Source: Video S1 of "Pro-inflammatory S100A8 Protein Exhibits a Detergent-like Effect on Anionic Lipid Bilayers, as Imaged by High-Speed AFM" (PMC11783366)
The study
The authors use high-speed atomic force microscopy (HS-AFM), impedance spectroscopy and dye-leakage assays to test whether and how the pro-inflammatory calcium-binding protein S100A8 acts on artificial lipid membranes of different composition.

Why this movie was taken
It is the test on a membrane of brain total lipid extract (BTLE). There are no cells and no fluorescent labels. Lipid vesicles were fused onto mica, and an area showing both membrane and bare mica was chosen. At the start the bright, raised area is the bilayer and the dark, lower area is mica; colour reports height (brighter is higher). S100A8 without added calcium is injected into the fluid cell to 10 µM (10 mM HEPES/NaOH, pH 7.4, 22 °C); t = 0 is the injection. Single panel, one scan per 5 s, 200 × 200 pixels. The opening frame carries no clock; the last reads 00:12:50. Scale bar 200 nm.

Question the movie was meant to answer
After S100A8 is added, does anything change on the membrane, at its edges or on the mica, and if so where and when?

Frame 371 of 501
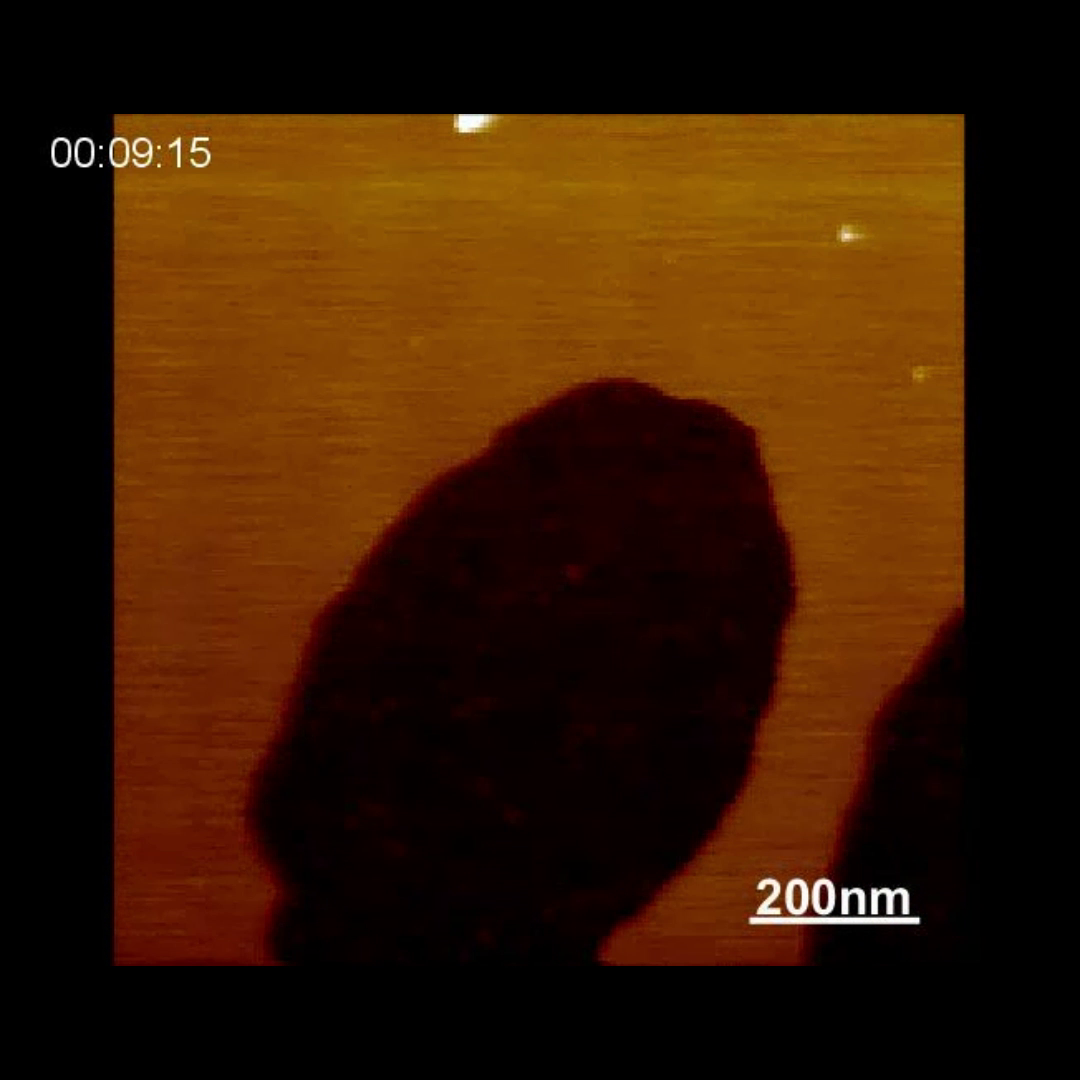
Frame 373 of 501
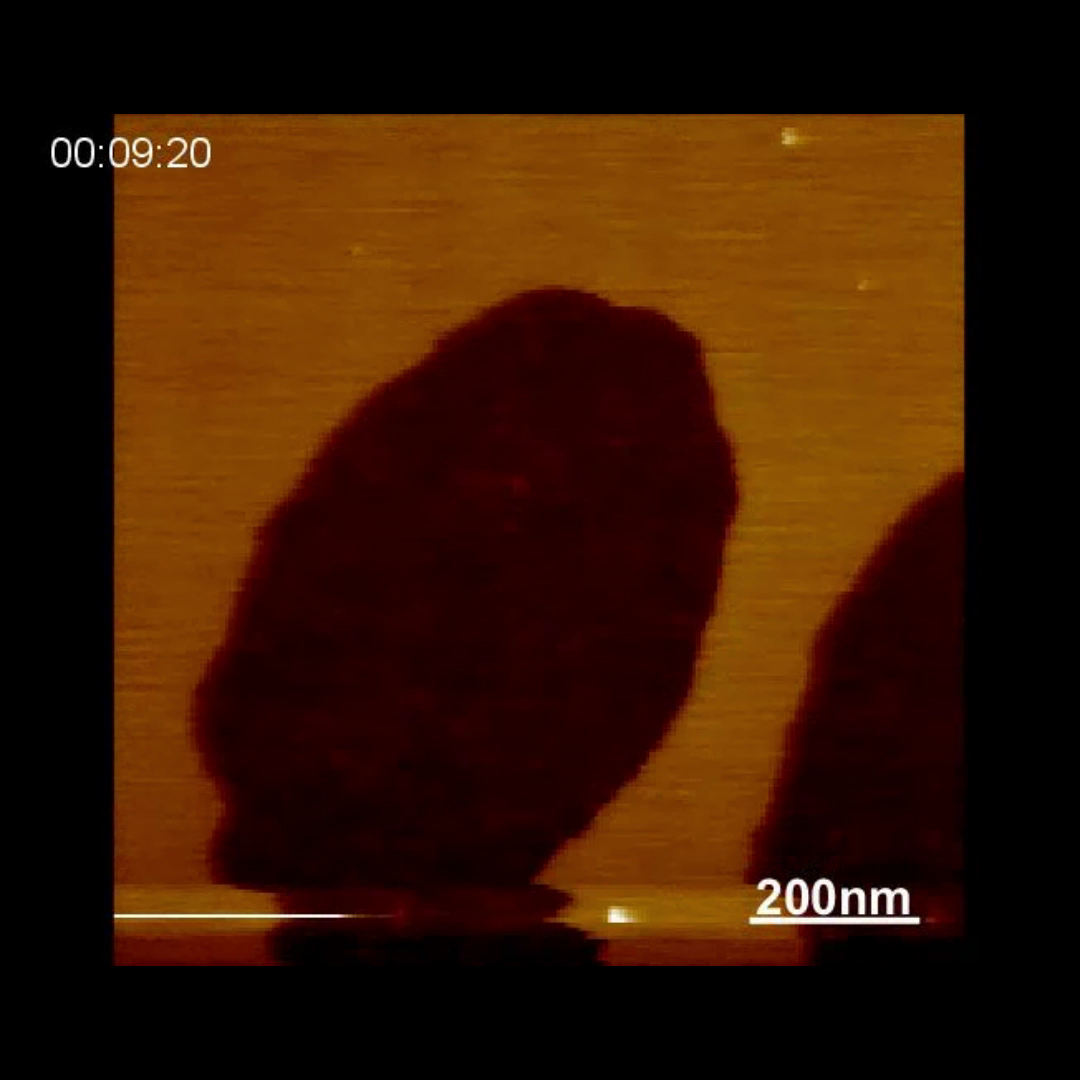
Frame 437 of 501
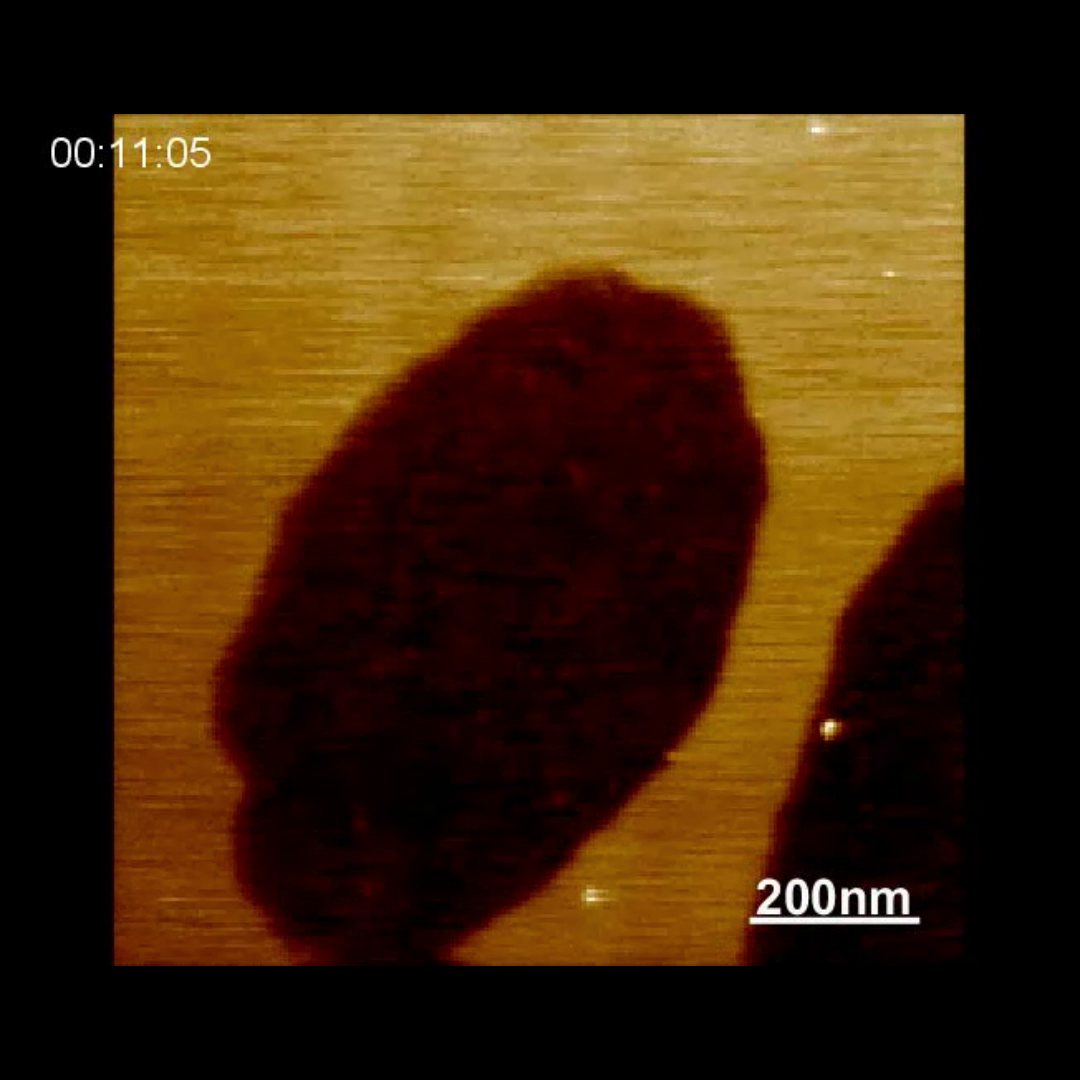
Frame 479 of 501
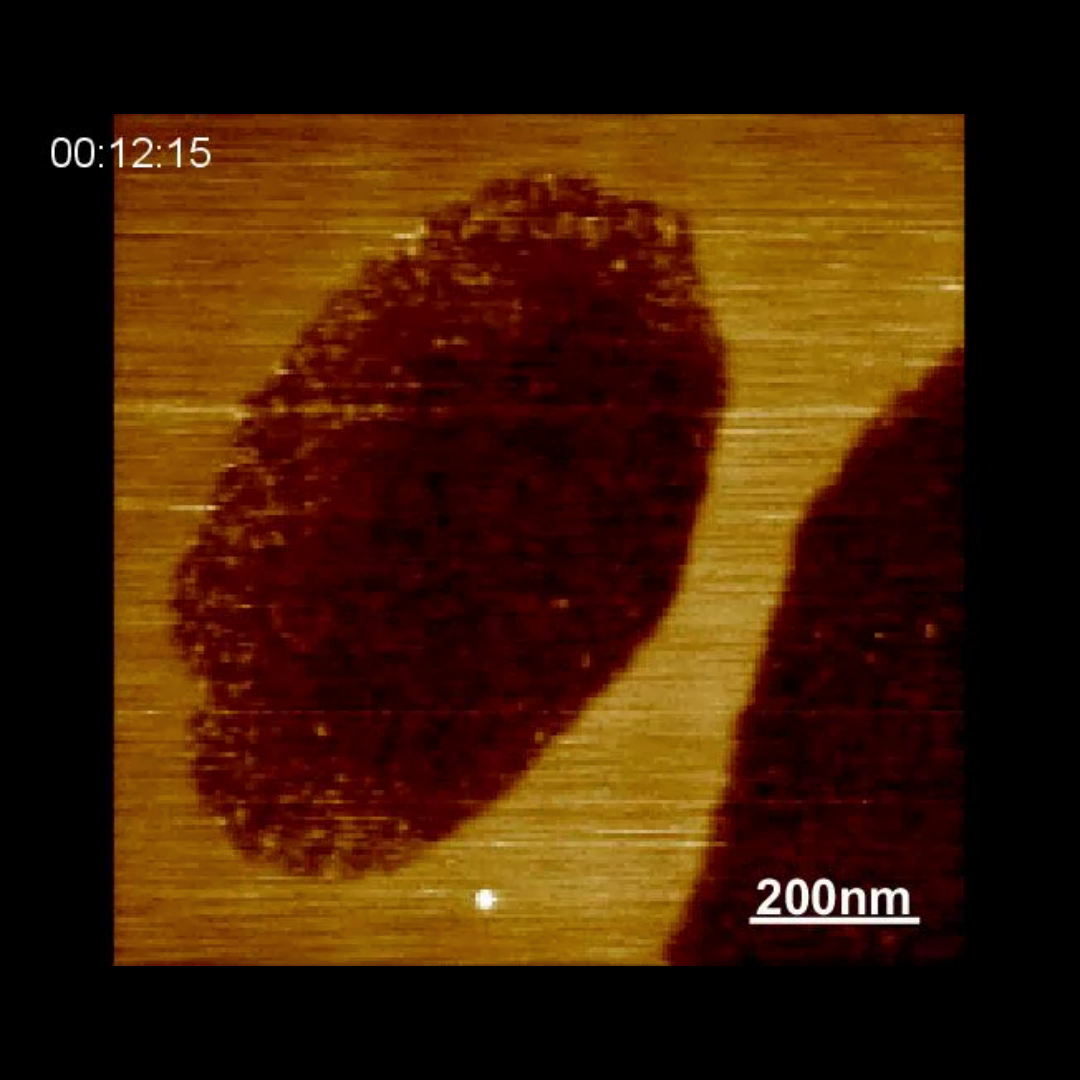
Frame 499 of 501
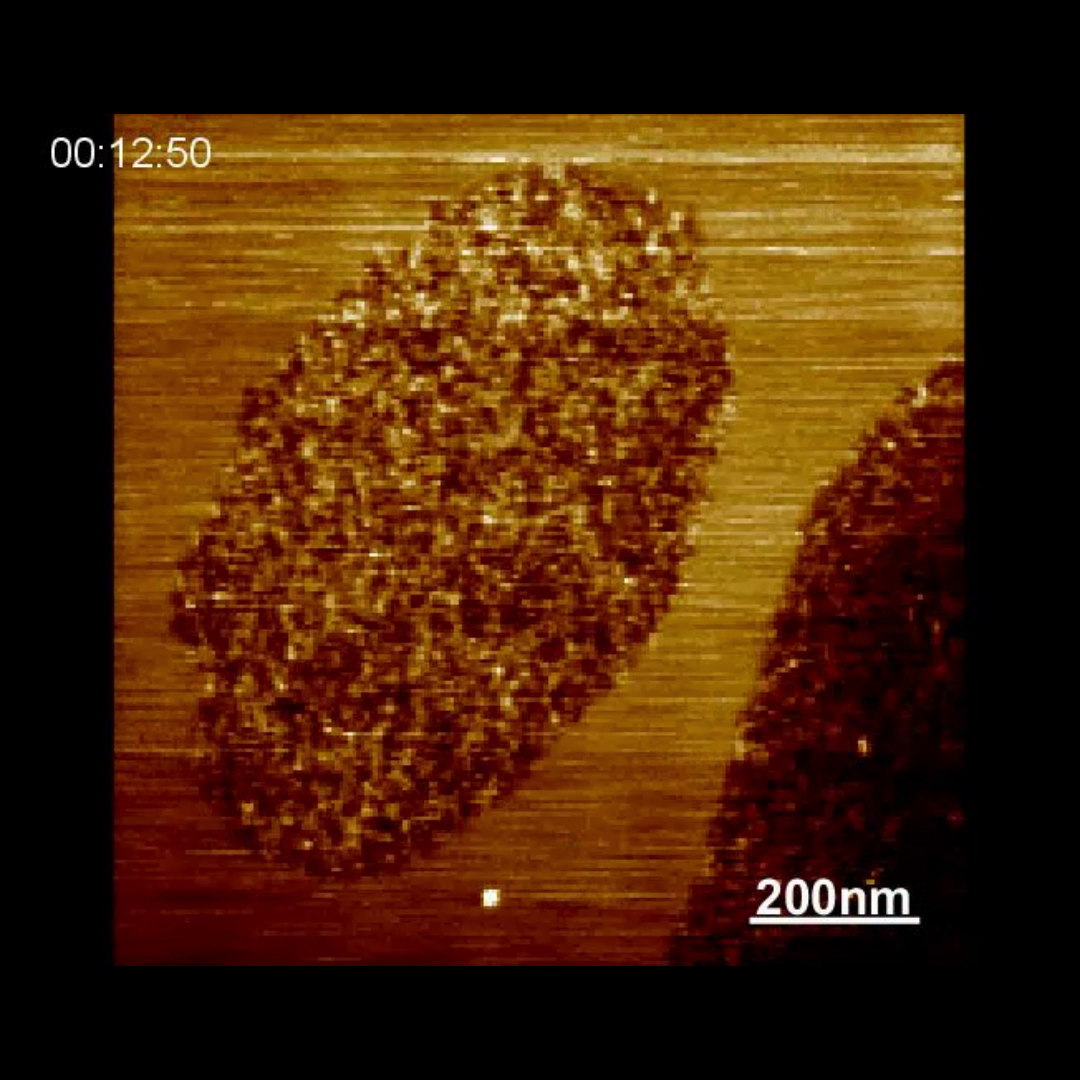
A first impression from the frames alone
A tall granular layer starts at the lipid edge and invades already coated mica as a front that follows the rim contour. Seen: after minutes of even fine coating, a few isolated taller grains stand on the broad-sheet rim at 11:35. They become a continuous band by 12:00 and a broad zone by 12:15-12:25, with lower mica still toward the bridge. The band follows the curved rim around both ends, so a straight wave crossing the field does not describe it well. My notes put the advance at about 3-5 nm/s. Inference: the bilayer edge, or material delivered from it, nucleates or feeds a second assembly step on a primed mica surface. The lipid would then act as a starter for assembly on the neighbouring surface while staying visibly intact. A pure adsorption process from solution should not know where the edge is.

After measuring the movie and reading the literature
Taller protein layer invades mica from one rim
In one recording, about 11.5 minutes after the protein was added, a taller, grainy layer appeared beside one side of a gap in a lipid sheet and spread inward over mica that already had a thin coat; why it began there is untested, and a second lipid mixture did not show it.

The deciding controls do not exist in this data set: no rotated scan, no lipid-free mica, one BTLE movie. The nearest available test, the DOPC/CHOL movie, went against a need for lipid: mica hundreds of nanometres from the patch roughens in step with mica beside it. The cause is therefore untested.

What is seen is a late granular deposit that starts at the rim and moves inward, in 1 of 1 fully visible defect and 1 of 4 movies. The mica is evenly fine until about 11:15. A slightly raised halo and then separate grains appear along the top and left rim, and the band widens until the floor is full at 12:50. With the red channel as height and each scan's own outline, mica 20-35 nm from the broad-sheet rim rises from 10% of the bilayer step at 11:15 to 19% at 11:35, 39% at 11:55 and 51% at 12:25. Mica 90-130 nm in follows later. In mean height the bridge-side rim does not grow. The roughness front moves from 72 to 196 nm between 12:00 and 12:30, about 4 nm/s.

Distance to the broad rim is the best single predictor of onset (R2 0.71, against 0.66 for the window border, 0.62 for the scan line, 0.44 for a straight wave, 0.29 for any rim). It was chosen after the fact, and a plane plus scan-line or window distance fits slightly better than a plane plus broad rim. Linearised roughness weakens all fits.

A generic lipid-edge effect predicts an active bridge rim. Weak grains and a modest roughness excess are there, but no growth in mean height. Scan geometry is nearly as likely as my preferred reading: in both defects the strongest rim is left/upper, and the second defect seeds across the bridge from the weak face. HS-AFM tips are known to dislodge bound protein. Against a pure tip effect, the two left rims start about 45 s apart, grains are individually resolved, and the layer fills the interior.

My reading is uneven supply or retention of S100A8, first on the broad-sheet side. Spill from the sheet, a solution gradient and tip sweeping are not separated, and the identity of the grains is inferred.

The paper reports mica coverage complete by 12.8 min; its Figure 4A 750 s panel displays the half-filled state without describing a front in the passages read. Seven searches found no match. A repeat with the scan turned by 90 and 180 degrees would decide most of it.

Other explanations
1. Scan geometry / tip (about 35%). The early rims are largely those a left-to-right tip meets first or steps down from; it may press less there and sweep loose grains away elsewhere.
FOR: the strongest rims in both defects (2 of 2) are left/upper, and the uphill bridge face is weak; plane plus left-rim or window-border distance fits slightly better than plane plus broad rim; HS-AFM tips are reported to disrupt bound protein and parachute.
AGAINST: the two left rims start about 45 s apart; the layer fills the interior; discrete grains are resolved, unlike the smooth 12:35 scan; S2 has no left/right or edge asymmetry. Scan direction is inferred from tails.

2. Lipid edge as nucleator, the reader's version (about 15%).
FOR: both defects start at rims; weak grains also stand on the bridge rim, with a modest roughness excess.
AGAINST: mean height at the bridge rim does not grow from 11:15 to 12:15, same lipid; S2 mica far from lipid roughens in step with mica at the patch.

3. Display or feedback artefact only (about 5%). Brightness does fake graininess at 11:20, but the front survives the red channel and row levelling.

4. Lipid leaving the rim rather than protein (about 5%). Height cannot exclude it; the hole area does not grow (13,818 px at frame 398, 13,579 at 479).

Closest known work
Nearest opened: PMC11783366 (source), same data; it reports mica coverage and pictures the half-filled state. What is left as new is the measured rim-following front (timing, speed, bridge-side weakness) in one defect, not a mechanism.
PMC4642933 (opened in passages): MinE fragment on bilayers with bare-mica gaps; ribbons form only on the membrane, just aggregates on mica, so lipid favours assembly on itself rather than a front onto mica.
PMC7496922 (opened in passages): HS-AFM tip disrupts bound streptavidin and parachutes; supports the tip rival, no lipid edge.
PMC4560778 (abstract only): DNA origami is mobile and assembles on mica-supported bilayers; lateral supply is possible, no front onto bare mica.
PMC11429797 (abstract only): S100A9 fibrils with calcium; different protein and structure.
Seven searches returned no rim-started second protein layer on mica; open literature only.

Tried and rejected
- Brightness-sum roughness and a fixed bilayer-fraction threshold: distorted by nonlinear colour and row brightness; replaced by the red channel.
- Cross-registering early scans to a late outline: misplaced the rim; replaced by each scan's own outline.
- Straight travelling wave: R2 0.44, rejected as a sole account.
- 11:20 graininess as an early start: a display effect.
- Streakiness of the bilayer as a sign of mobile protein: the sampled strip overlaps the defect rim, so not used.

